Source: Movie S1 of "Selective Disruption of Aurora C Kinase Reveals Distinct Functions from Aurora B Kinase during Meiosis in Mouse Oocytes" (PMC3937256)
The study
The authors inject cRNA into full-grown mouse oocytes, let them mature in culture, and test what Aurora C kinase (AURKC) does in meiosis I, separately from the related Aurora B kinase. Their main tool is a mutant AURKC, called AURKC-LA, changed in its ATP-binding pocket.

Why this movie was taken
It is the control for a matching movie of an oocyte expressing AURKC-LA. One living control oocyte expresses histone H2B-mCherry (red), which marks the chromosomes, overlaid on the grey bright-field image. The main text says H2B-GFP, but the caption and figure legend say H2B-mCherry. The exact control injection is not stated for this movie (elsewhere, PBS or Gfp cRNA). Single panel, 20× objective, 37°C. The movie begins at pro-metaphase I. One frame every 20 min, 19 frames; printed clock (h:min) runs from 02:20 to 08:20; its zero point is not stated in the caption. Scale bar 50 µm.

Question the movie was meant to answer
How are the chromosomes arranged in a control oocyte from pro-metaphase I onwards, and how does this change with time?

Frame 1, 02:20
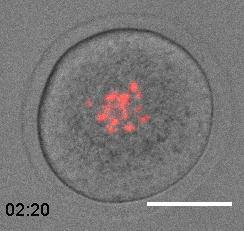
The mouse oocyte is in pro-metaphase I, with its chromosomes condensed but not yet organised into a plate. H2B-mCherry labels separate clumps scattered near the cell centre, one lying well apart from the rest, and no germinal vesicle outline remains, consistent with nuclear envelope breakdown already having happened. A mouse oocyte carries 20 bivalents, each a pair of homologues held together by crossovers and cohesion; fewer clumps are distinguishable here, probably because bivalents overlap or lie out of focus.

From other work, the oocyte builds its spindle without centrioles, from many microtubule-organising centres and chromosome-driven microtubule growth. Bivalents first gather around the forming spindle, then congress to its equator as kinetochores attach to microtubules. Aurora B and C, in the chromosomal passenger complex, destabilise wrong attachments so that homologues become linked to opposite poles. An actin-dependent process then moves the spindle to the cortex, where homologues separate and one set enters a small polar body.

This control sets the normal course against which AURKC-LA can be judged. The spindle is unlabelled, so chromosome position must stand in for attachment and alignment. The oocyte is still round inside its faint zona pellucida, with no polar body visible.

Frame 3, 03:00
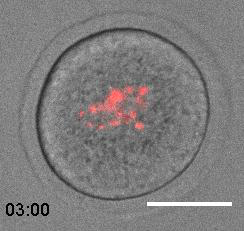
The oocyte is still in pro-metaphase I, and its bivalents are being moved about without yet converging on a plate. The H2B-mCherry clumps change places and grouping at each 20 min step, and by 03:00 they form a looser, slightly flatter group about 44 µm across, up from 38–39 µm at 02:20–02:40, with a dense patch on one side and smaller clumps strung out around it. By the printed bar the oocyte itself is about 99 µm wide, against 70–80 µm reported for mouse oocytes (PMC4728387), so distances in this movie may be overestimated and are best compared with one another. Individual bivalents cannot be followed at this interval, so the distant clump seen earlier cannot be securely matched to one now.

The flattening may mean that the bivalents are beginning to spread around an elongating spindle, but rotation of the group or movement through focus could give a similar view. In other work on mouse oocytes, kinetochore attachments are mostly unstable at this stage and stabilise only gradually from late prometaphase (PMC12214816), with Aurora kinases helping release the wrong ones. The chromosomes remain central, so no migration to the cortex is evident.

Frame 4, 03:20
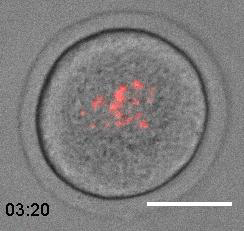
The bivalents are still being rearranged in pro-metaphase I, and the oocyte has made no clear progress towards a plate. The dense H2B-mCherry patch seen at 03:00 has given way to a narrower, uneven row about 20 µm long through the middle of the group, with a distinct clump now separate to one side. Other clumps remain scattered on both sides of the row, and the whole group still spans about 45 µm.

The row could be an early gathering of some bivalents near a forming spindle equator, but a chance overlap or a turn of the group would look the same, and it needs to persist to count as congression. The focal plane also changes between 03:00 and 03:20: the oocyte's rim thickens and the visible H2B-mCherry falls by about a quarter, so some of the opening-out and the fainter clumps probably reflect a different optical section rather than chromosome movement or loss of histone. The continued spread suggests that many bivalents are not yet stably bi-oriented, although attachment itself is not visible here. The group stays central.

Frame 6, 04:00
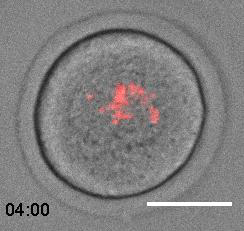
The oocyte is still in pro-metaphase I, but its bivalents now look partly gathered, with fewer isolated ones on one flank. The central H2B-mCherry row has stayed in roughly the same place through 03:40 and is now thicker and nearly continuous, a little over 20 µm long. That persistence makes a chance overlap less likely than at 03:20 and favours early congression, although the row is still ragged. On one side, the several scattered clumps of 03:40 are reduced to one faint outlier and another close to the row, so bivalents there have probably moved inward, or some have left focus.

On the other side, bivalents curve in an arc ending in a bright, separate clump, leaving a chromosome-poor space between arc and row. They may lie around the unlabelled spindle; in other work, mouse bivalents form a belt around it before aligning. The group still spans about 43 µm, so alignment is far from complete, and it shows no clear approach to the cortex.

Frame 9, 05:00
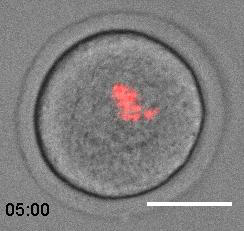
The oocyte is congressing most of its bivalents into one compact mass, a clear step from scattered pro-metaphase I towards a metaphase plate. The arc at 04:00 closes in on the central row by 04:20 and has largely merged with it by 04:40, filling the space between. By 05:00 H2B-mCherry marks an oblique bar about 26 µm long and 12 µm wide, and the whole group has shrunk from about 43 to 29 µm across. The gathering over successive frames supports the earlier reading of the row as early congression.

Not all bivalents arrive together. The faint outlier persists through 04:40, then is gone by 05:00, having either joined or left focus, while a clump on the opposite flank draws close but remains separate. These stragglers probably lack stable bi-orientation; in other work, Aurora kinases help such chromosomes release wrong attachments and try again. The bar is still thick and ragged, so alignment is incomplete, and it remains near the oocyte centre.

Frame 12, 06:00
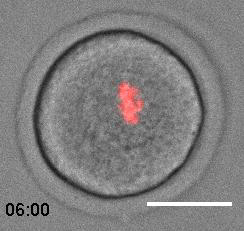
The oocyte has now gathered all its visible bivalents into one mass, so it is in late pro-metaphase or approaching metaphase I. The clump that stood apart at 05:00 has joined the main bar by 05:20, within one 20 min step. A faint H2B-mCherry spot shows on the opposite flank at 05:20 and is gone by 05:40. It may be the outlier lost at 05:00, but it lies beside the other end of the bar, about 16 µm from where that outlier was last seen, so the match is insecure.

From 05:40 to 06:00 the mass keeps its size, about 26 µm long and 13–14 µm wide, with a bump on one side where a bivalent probably lies off the equator, but its long axis turns by about 10°. The cytoplasmic granules do not turn with it, so the spindle may be rotating inside a still oocyte, or bivalents may be shifting within the mass. Rapid gathering has thus given way to slower adjustment. In other work on mouse oocytes, kinetochore attachments become stable only gradually from late prometaphase to the end of metaphase (PMC12214816), so error correction by Aurora kinases may still be under way. Homologues have not separated, and the mass has not clearly moved towards the cortex.

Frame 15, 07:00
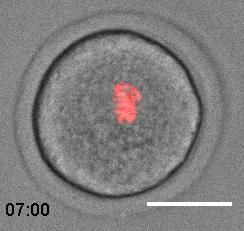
The oocyte is holding its bivalents together and adjusting them within a nearly complete metaphase I plate. Between 06:00 and 07:00 the H2B-mCherry bar stays about 25 µm long and finishes turning, by a further 5–8° reached mostly by 06:20, then keeps its orientation; the cytoplasm around it still does not rotate. One half now forms an even band about 12 µm wide, while the other half is still broadened to about 17 µm by a bulge on one flank. The bulge lay near mid-bar until 06:20 and lies closer to one end from 06:40. One off-equator bivalent may have shifted, another may have replaced it, or the plate may have turned slightly about its own axis.

No bivalent leaves the mass during this hour, so the gathering is being held. If the bar is a plate seen edge-on, the unlabelled spindle probably lies across its short axis, with opposing pulls on homologues keeping them near the equator. Crossovers and arm cohesion would still resist those pulls, as no anaphase separation is visible. The plate remains within about 10 µm of the oocyte centre, so cortical migration is not yet evident.

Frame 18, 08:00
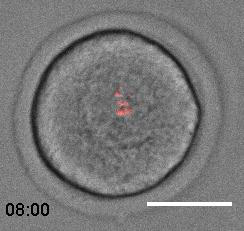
The oocyte is still holding most of its bivalents in the plate up to 07:40, but at least one is off the equator. The H2B-mCherry bar stays about 25 µm long, and the bulge on its flank opens by 07:40 into a clump partly separated from the bar by a narrow gap; a smaller lobe projects on the other flank, at one end of the bar, from 07:20. One or more bivalents may have slipped out, perhaps while correcting an attachment, although a turn of the plate could expose the same clump.

At 08:00 the visible label falls to about a fifth of its area within one 20 min step, leaving a few faint fragments that all lie within the plate's former outline. Chromosomes are very unlikely to have lost histone or dispersed so fast. The oocyte's rim and granules stay about as sharp as before, so the oocyte as a whole has not gone out of focus; weaker fluorescence detection or display is the likelier cause, although a spindle moving in depth on its own is not excluded. Anaphase is not supported, since no two separating sets or polar body are visible, but this frame cannot show whether alignment persists.

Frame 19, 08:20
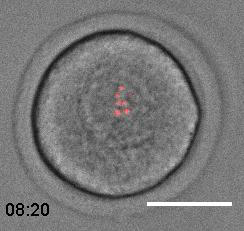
The oocyte ends the movie still in meiosis I, its visible bivalents in a column where the plate stood. H2B-mCherry now marks about five small, separate spots over roughly 18 µm, all within the plate's outline at 07:40. A very faint one lies over the bar's own shoulder, and nothing clear remains where the clump stood off the bar, so that bivalent's position is no longer known. The blurred fragments of 08:00 have become distinct spots within 20 min, but the signal stays well below its earlier level. A failed exposure in one frame alone therefore no longer explains the loss. The oocyte's rim and granules are still about as sharp as at 07:40, so lasting weaker detection or display, leaving only the brightest parts of the plate, is more likely than the plate breaking up.

No second chromosome group or polar body is visible, and the column remains within about 10 µm of the oocyte centre, so neither anaphase I nor cortical migration is evident. In other work, mouse oocytes enter anaphase I about 7–9 h after nuclear envelope breakdown (PMC6168559); as this clock's zero is unknown, the movie may simply end too early. This control thus shows scattered bivalents congressing by about 05:00–06:00 into a largely aligned plate, although the dim last frames cannot show whether every bivalent stayed aligned.

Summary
In the mouse oocyte's meiosis I, kinetochores and microtubules bring bivalents to the spindle equator, while crossovers and cohesion keep homologues joined. In other work, Aurora B and C release wrong attachments during this process; neither kinase nor spindle is visible here.

At 02:20 the bivalents were condensed and scattered near the oocyte centre. They changed places until 03:20, when a ragged row appeared among them, partly helped by a focus change. The row persisted and thickened by 04:00, and by 05:00 most bivalents had congressed into one bar, with a straggler beside it that joined by 05:20. From 05:40 to 07:00 the oocyte held them in a nearly complete plate that turned by nearly 20°, with a bulge on one flank that opened into a partly separate clump by 07:40. H2B-mCherry then fell sharply, leaving a column of dim spots at 08:20 within the old plate outline, more likely through weaker detection than loss of focus. The oocyte showed no anaphase, polar body or clear cortical migration.

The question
The movie answers the question partly. The control oocyte's chromosomes begin scattered (02:20), start gathering into a row (03:20–04:00), form a thick bar (05:00) and become a largely aligned, central plate (05:40–07:00). Congression therefore takes roughly three hours of filming.

The end state is less clear. A clump lay off the bar at 07:40, and the weak label at 08:00–08:20 cannot show whether alignment persisted. With no kinetochore or spindle marker, bi-orientation is not shown, and one oocyte cannot show normal variation. In the matching AURKC-LA movie, chromosomes stay scattered around a central mass from 05:00 to 08:20 on its clock, when this control has a compact bar or plate at least until 07:40; one oocyte each cannot establish the effect, which needs counts across many. Distances rest on the printed bar, which makes the oocyte 96–100 µm wide against 70–80 µm reported (PMC4728387), so they may be too large by about a quarter.

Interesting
1. The oocyte's outline forms a blunt corner on one side, sharpening mainly from 05:40 to 06:20 and then staying. It lies roughly along the spindle axis inferred from the plate, so the cortex may be changing locally before migration. However, a weaker corner appears about 80° away, and the oocyte's apparent diameter falls by about 4% over the movie, so shrinkage or contact could also explain it. I am fairly sure of the shape but unsure of its cause. Imaging F-actin and the spindle in three dimensions would test this.

2. A bivalent or group apparently left the plate late (bulge at 07:00, separate clump at 07:40). This could be renewed error correction, or a tilt exposing a chromosome that never aligned. Confidence is low to moderate. Tracking labelled kinetochores in z-stacks every 2–3 min, with and without Aurora inhibition, would separate these.

3. The bar turned by about 20–25° from 05:00 to 07:00, mostly between 05:40 and 06:20, while the cytoplasmic granules did not rotate. The whole oocyte therefore did not turn. The spindle may rotate while still central, but late-joining bivalents could reshape the bar. Confidence in the turn is moderate to high, in its cause low; labelling spindle poles would decide.

